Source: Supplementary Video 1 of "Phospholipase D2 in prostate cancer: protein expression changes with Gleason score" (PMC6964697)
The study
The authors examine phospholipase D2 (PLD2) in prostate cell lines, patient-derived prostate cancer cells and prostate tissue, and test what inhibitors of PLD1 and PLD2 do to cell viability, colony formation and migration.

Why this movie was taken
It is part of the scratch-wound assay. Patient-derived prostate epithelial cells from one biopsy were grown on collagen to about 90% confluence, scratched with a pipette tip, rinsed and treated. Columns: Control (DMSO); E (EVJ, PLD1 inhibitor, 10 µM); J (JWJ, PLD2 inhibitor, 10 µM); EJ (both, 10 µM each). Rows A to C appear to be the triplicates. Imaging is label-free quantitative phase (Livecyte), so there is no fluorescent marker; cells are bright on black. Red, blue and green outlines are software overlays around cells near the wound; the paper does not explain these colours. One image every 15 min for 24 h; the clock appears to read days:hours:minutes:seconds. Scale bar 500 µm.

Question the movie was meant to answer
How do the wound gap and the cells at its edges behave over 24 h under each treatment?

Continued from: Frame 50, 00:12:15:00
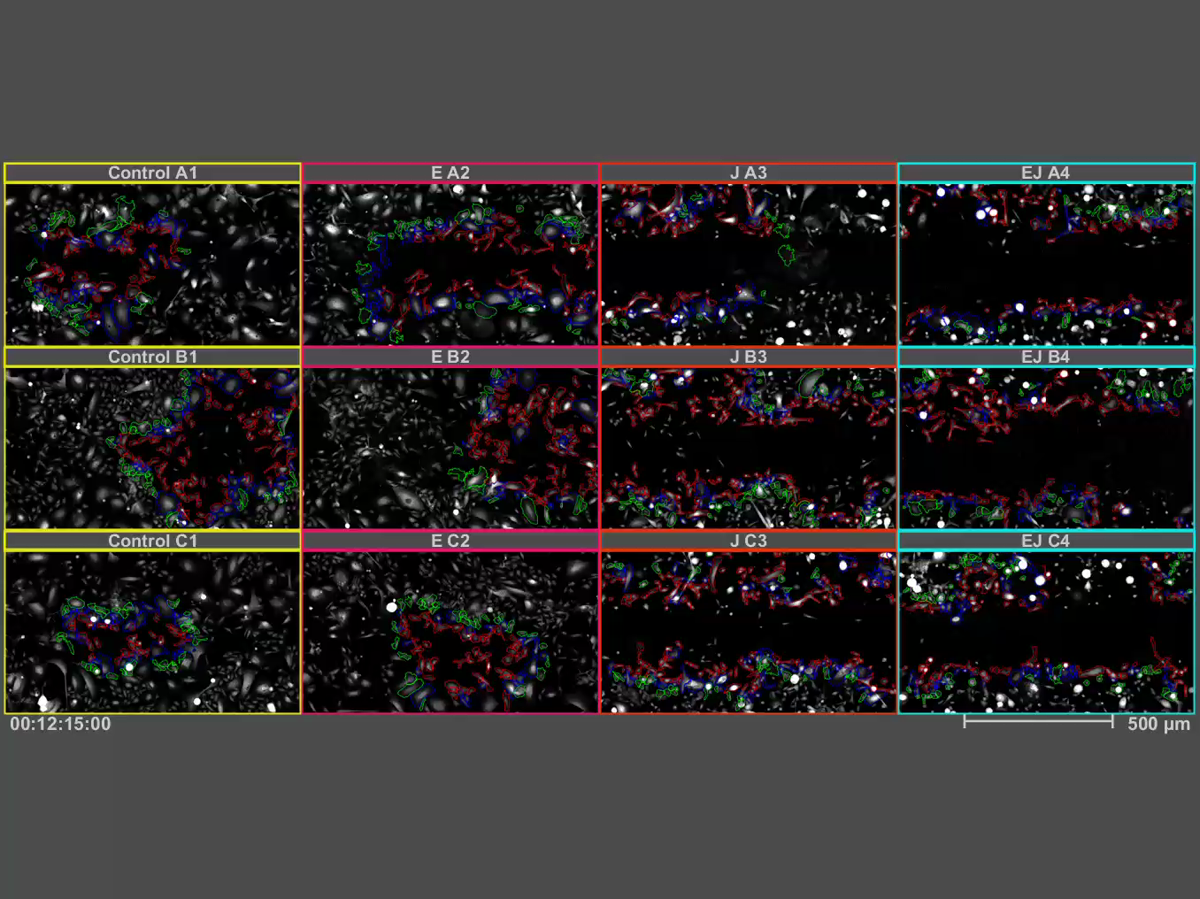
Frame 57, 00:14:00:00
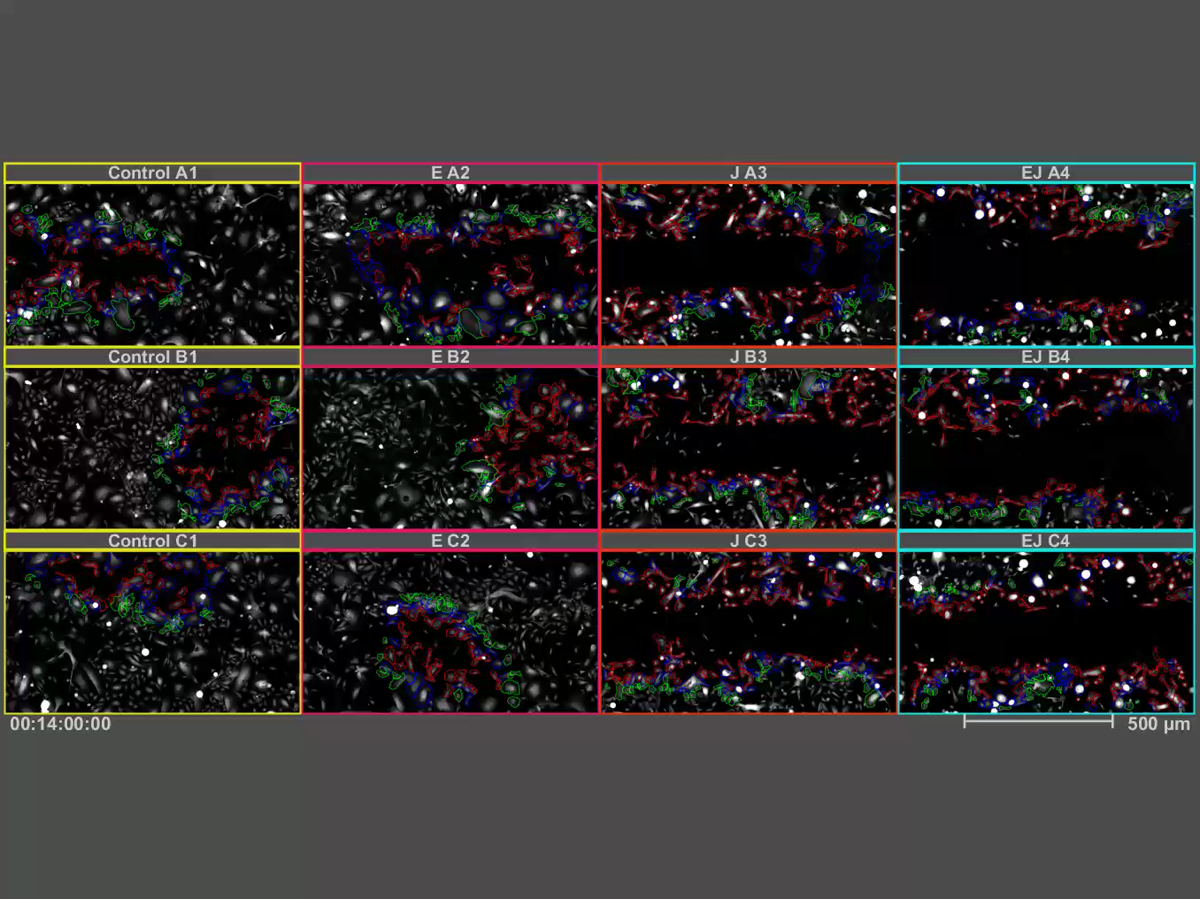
The control and EVJ layers are still filling by scattered crawling, and Control C1 now has cells spread sparsely across its former wound. Its marked pocket vanished between neighbouring frames and the outline moved to a loosely populated area near the upper margin, so this records occupancy crossing a detection threshold, not sudden sealing. Small cells have also tightened Control B1's pocket and become dense in E B2, while Control A1 keeps an open slot and E A2 still lags.

Gaps between cells persist even where colonisation is most advanced, so motility is probably running well ahead of junction rebuilding.

JWJ and double-treated margins send out elongated cells. Under JWJ, a thin scatter of single cells now lies in the gaps of J B3 and J C3, but only a few have reached the middle; in the double-treated wells the central strip is almost bare. Thick, round cells persist, so PLD2 dependence and poor health are still unresolved. The outlines crossing J A3 keep shifting around diffuse texture, so they mark background and not a bridging cell.

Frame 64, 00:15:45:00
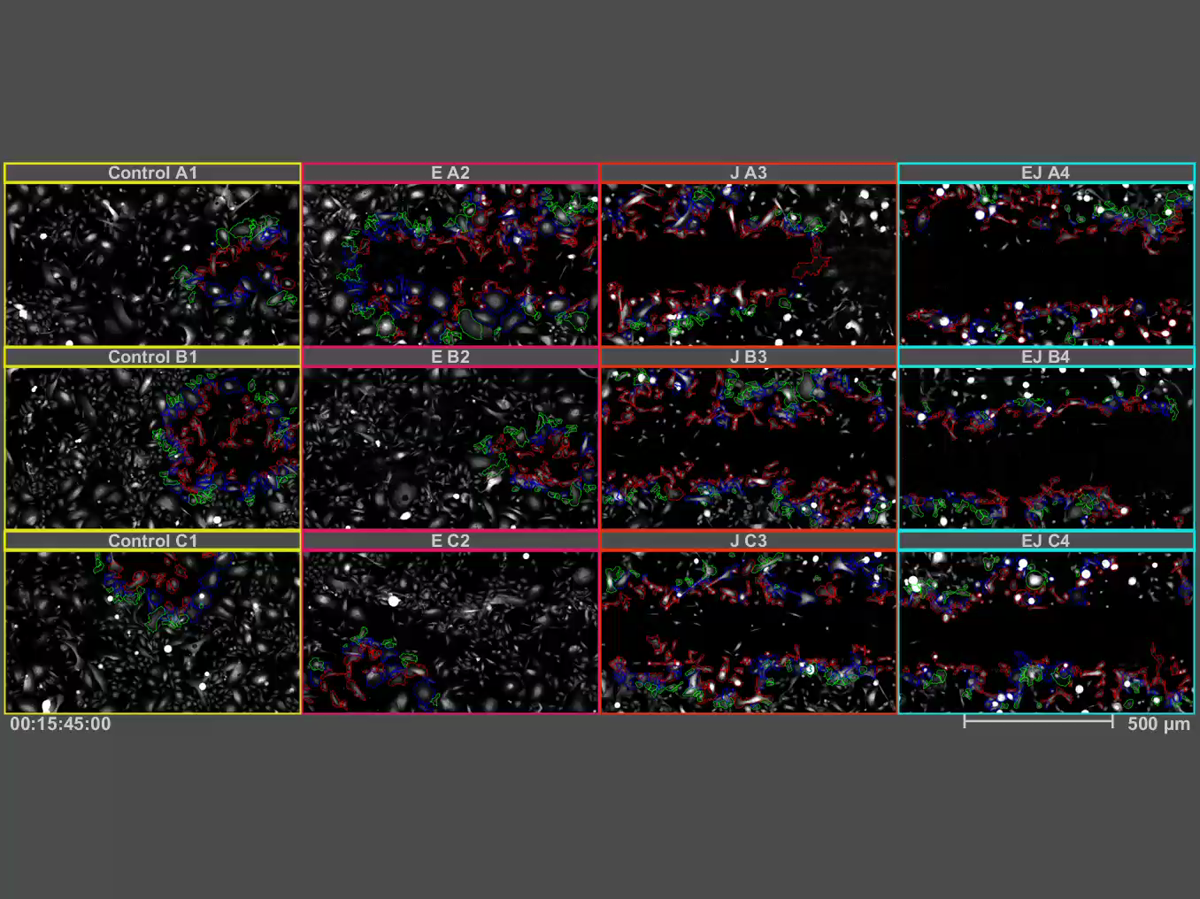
Control and EVJ cells continue to infill, by scattered crawling and now visibly by some division. In Control B1 a small cell near one end of the wound rounds up, stays bright and compact for about 30 minutes, then splits into two bodies that move apart, the pattern expected of mitosis. One such event does not give a rate, but it offers a source for part of the rise in cell number.

The laggards are catching up. Control A1's slot now holds separate cells from both borders. The outline's last-minute shift to another sparse stretch follows this gradual filling and is not a sudden closure. In E A2, small cells have reached mid-gap and intermittently link the margins in the software's segmentation, although open collagen remains around them. All three EVJ replicates can therefore colonise the wound, which further weakens a PLD1 requirement if inhibition is effective. In Control B1, cells are entering the pocket from several sides. E B2's outlined pocket shrinks and swells between frames while the cells inside it change little.

JWJ and double-treated cells still extend from the margins, most visibly in J B3 and J C3, but add little occupancy. Persistent protrusion argues against complete motility failure, yet the many thick, round cells leave poor health unresolved.

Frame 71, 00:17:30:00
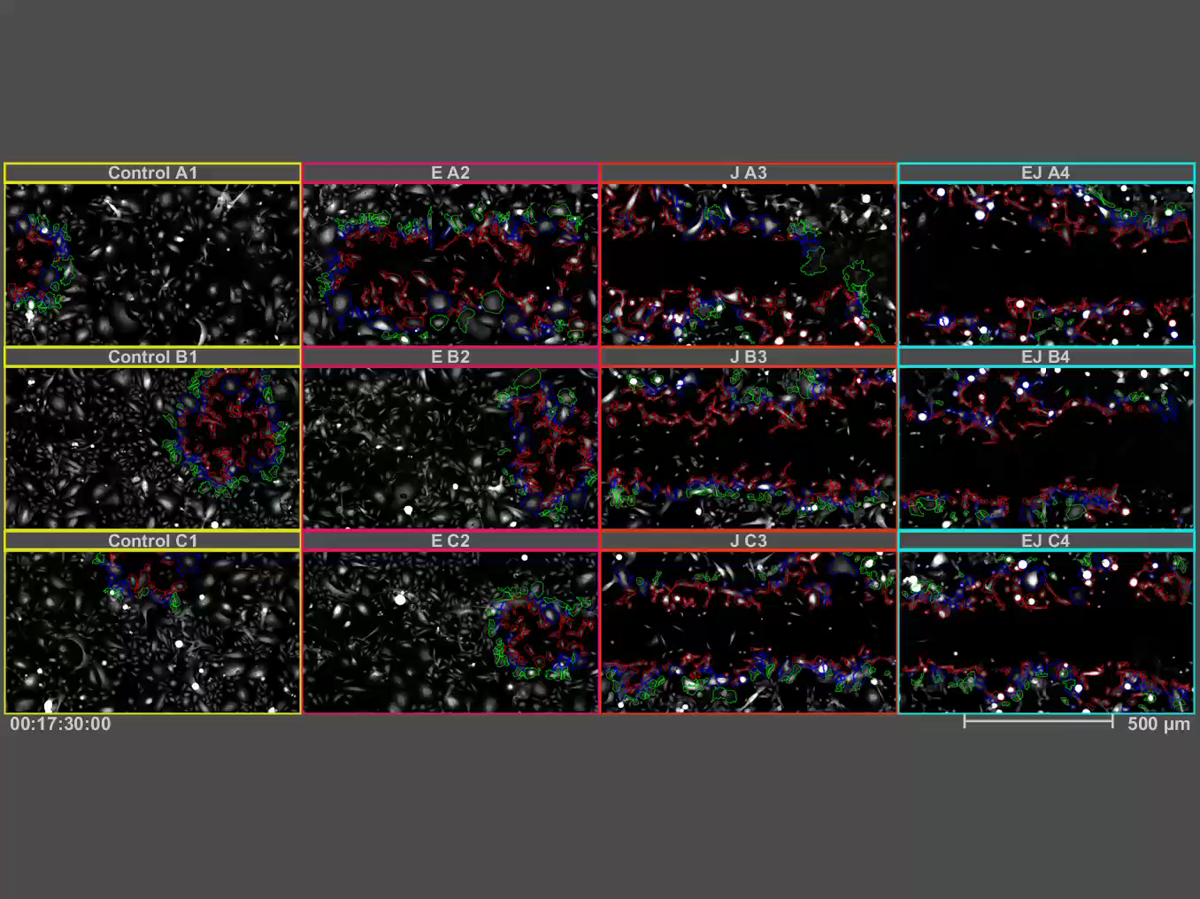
In Control C1 and E C2, the most advanced wells, cells have spread until the former wound is hard to tell from the sparse layer around it, with the gap now about as densely occupied as the margins. In E C2 the outline moves from one sparse patch to another while the cells themselves rearrange only gradually, so small differences in local crowding probably now decide which space is marked. These cells have recolonised the collagen without visibly rebuilding a tight sheet.

The other wells are behind. Control A1 is populated along its length but still thinly, and its outline hops repeatedly between opposite ends. Control B1's pocket and the corresponding part of E B2 remain sparser than the rest of their wounds. E A2 still lags, although cells from its lower margin reach well into the gap.

JWJ and double-treated cells extend slender outgrowths, notably from the upper margin of EJ B4. Under JWJ the middle of the gap holds only scattered single cells, and in the double-treated wells it is almost bare. Their protrusions still gain little ground, consistent with PLD2 dependence, with poor health still possible.

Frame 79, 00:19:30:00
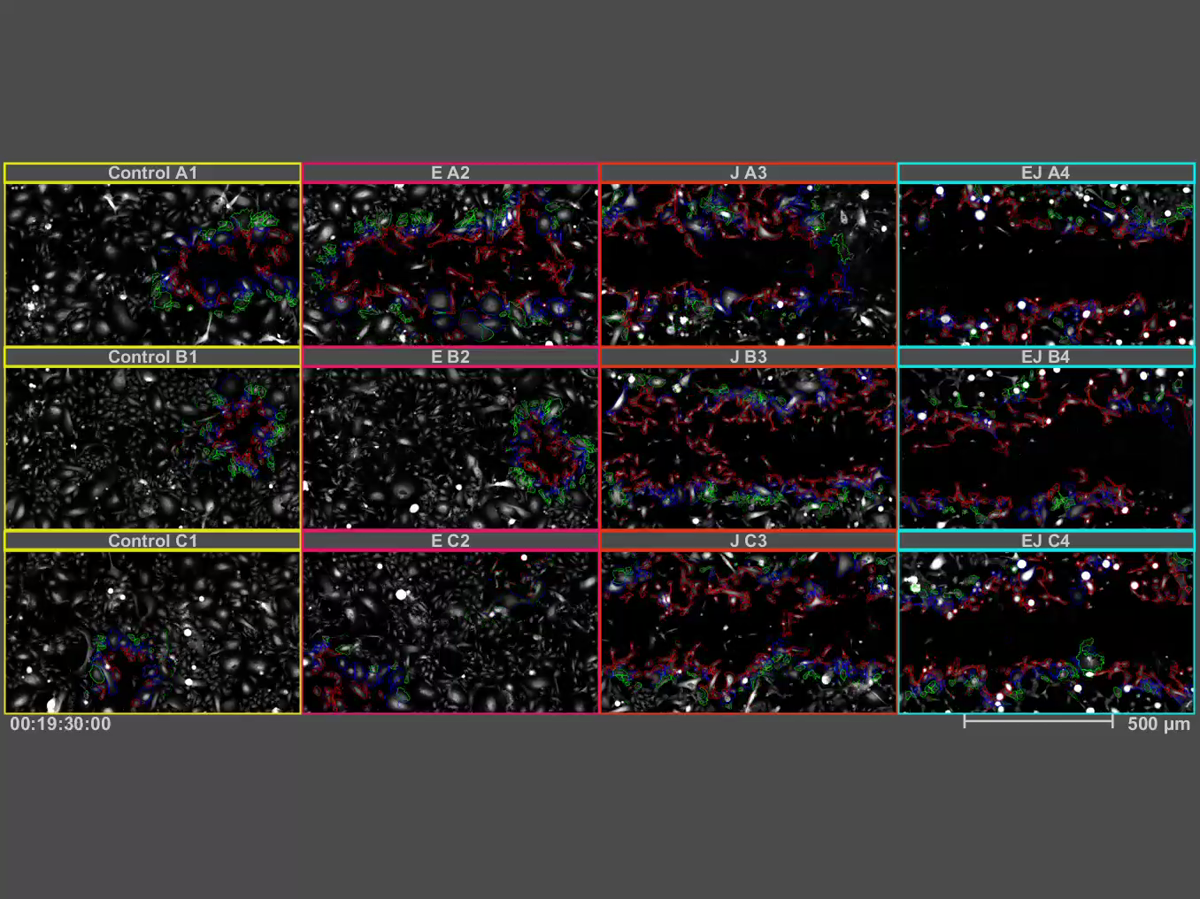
The cells under JWJ alone keep up a slow, sparse advance with no sudden gain, so blocking PLD2 looks more like a slowing of migration than a stop. In J B3, elongated cells from the lower margin reach well inward, and in J C3 scattered single cells and one branched cell near the upper edge lie in the gap; the outline that nearly joins the margins there is brief and is not a meeting of two fronts. Double-treated wells, especially EJ A4, still keep a wide bare strip. Residual PLD1 activity may partly supply phosphatidic acid when only PLD2 is blocked; however, EJ wells also began with many thick, round cells, so poorer health or combined toxicity could explain the difference.

Small cells under EVJ have enclosed E B2's remaining opening, and Control B1's pocket has shrunk until that end of the wound is nearly as populated as the rest. E A2 stays largely open. Control A1 still has a sparse slot with a bare centre.

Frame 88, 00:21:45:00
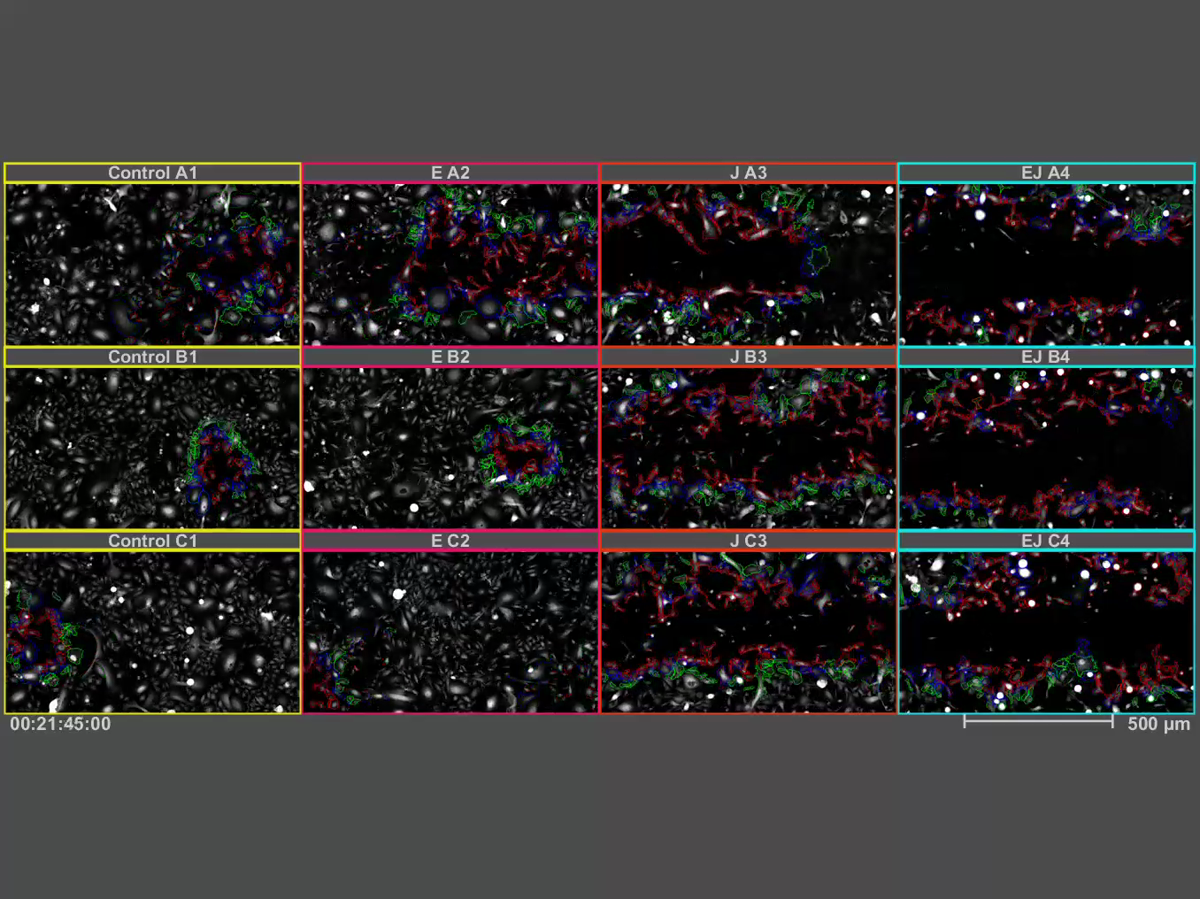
The last sparse pockets in Control B1 and E B2 have filled, so these wells now look alike along the length of the wound. For hours those pockets had been less populated than the rest; once they matched it, the marked opening began to jump to other loosely populated places between neighbouring frames, as it does in E B2, while the cells shift only gradually. In E C2, occupancy has levelled off, which suggests that cells there now mainly redistribute. Control B1 and Control C1 are still becoming denser, so further crawling, division or both continue. Cells remain separate, with no visible tight sheet.

The slower wells still gain: small cells from both borders thinly populate one end of E A2 and scatter through the rest, and Control A1's slot is filling too.

Under JWJ, J C3 keeps its scattered single cells without any joining of the margins, and followers do not consolidate behind them. Double-treated gaps stay broadly bare, most clearly EJ A4, where thick, round cells still leave poor health as an alternative to blocked PLD signalling.

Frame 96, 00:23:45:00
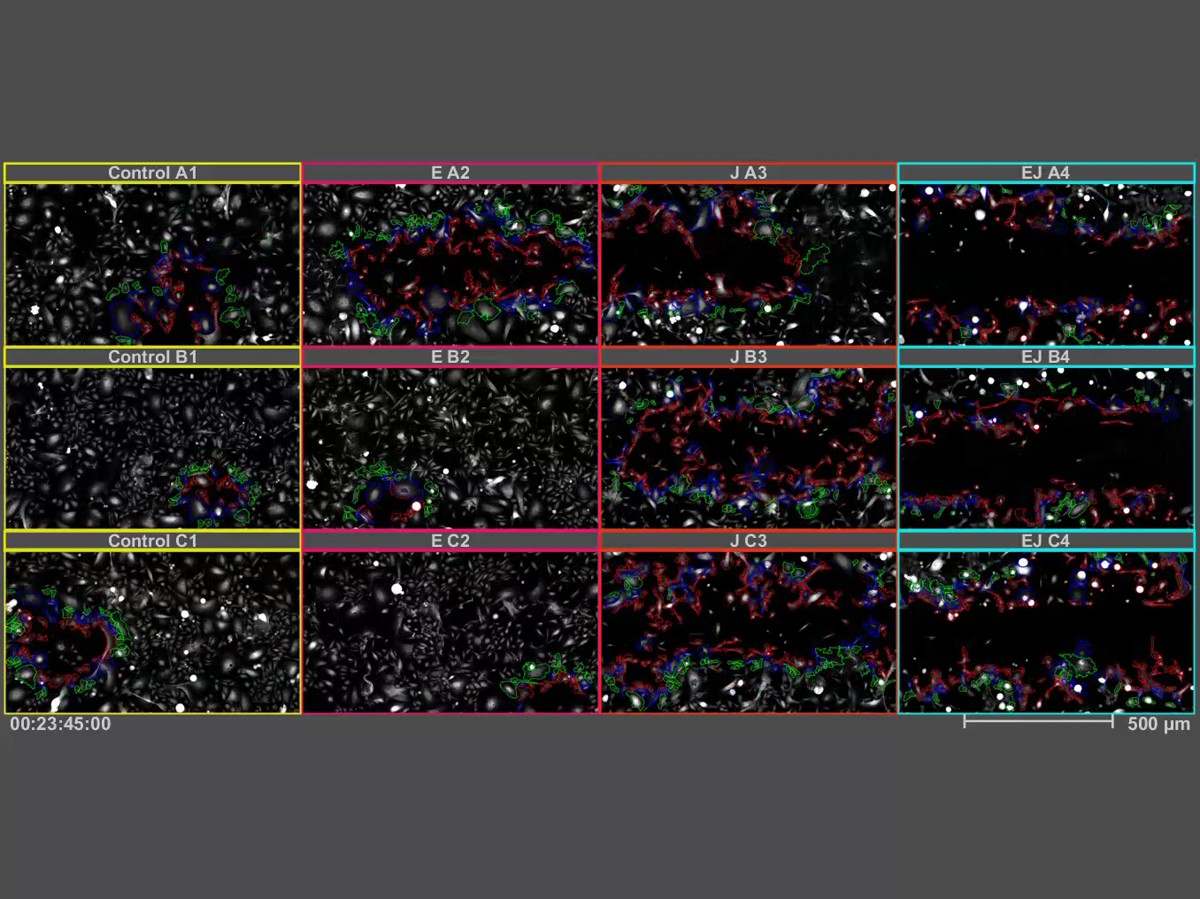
By the end of the day, small motile cells have recolonised most of the control wounds and two of the three EVJ wounds, but as a sparse population without a visible tight sheet. In E B2, a few more cells enter the last marked pocket; the outline then jumps to a patch around large, flat cells, so it is following local crowding rather than a wound reopening. E A2 still has a broad, thinly occupied stretch in its middle.

Under JWJ, elongated cells from both margins of J B3 intermittently link across one end, with open collagen beyond, consistent with slow, poorly consolidated advance. Double-treated cells still protrude, but their central strips remain almost bare in all three replicates.

Overall, cells can migrate under EVJ without a consistent block, JWJ alone slows colonisation, and the combination slows it most; E A2 overlaps the best JWJ well. Cell number in view follows the same order: it has risen by half to more than double in control and EVJ wells and by roughly a third to a half under JWJ, but hardly changed with both drugs. This fits a PLD2 contribution to migration, with PLD1 perhaps partly compensating, but reduced growth or survival, and the thick, round cells present from the start, leave the cause unresolved.

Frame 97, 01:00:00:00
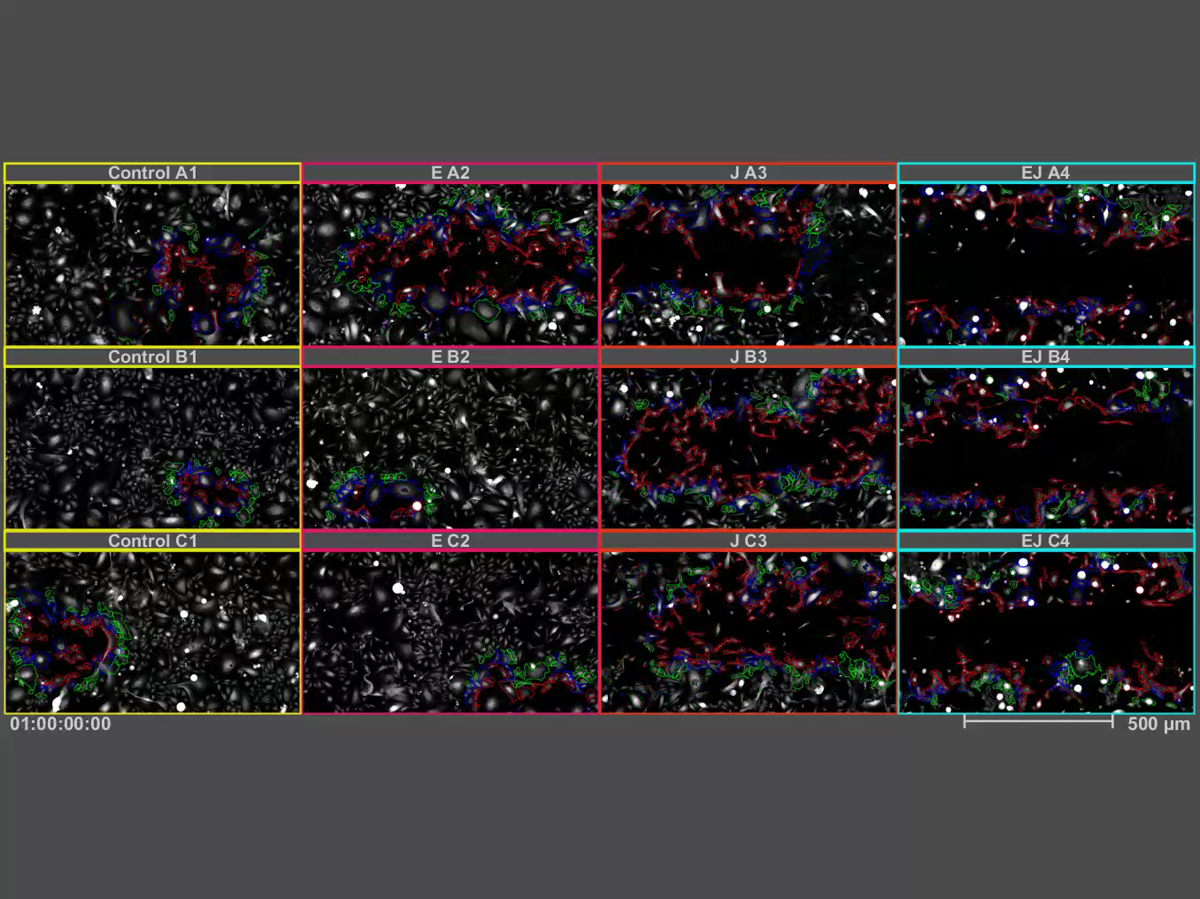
The cells barely advance in these last 15 minutes, as expected for crawling that gains ground over hours. In E B2, small cells shift slightly around large, flat neighbours that hold their places, in line with broader, longer-lived adhesions in the spread cells. The E C2 outline widens to take in more of a sparse patch with no matching retreat of cells.

Under JWJ, J C3's outline now closes across one end of the gap where it was open before, but the few slender cells there have hardly moved. This again looks like thin occupancy crossing a threshold, not a new bridge. Double-treated wells keep nearly bare central strips.

E A2 keeps its broad gap beside two recolonised EVJ wells, so variation between replicates remains as large as some differences between treatments. Double treatment still gives the clearest and most consistent impairment, with drug action on migration, reduced growth and poor cell health not separated.

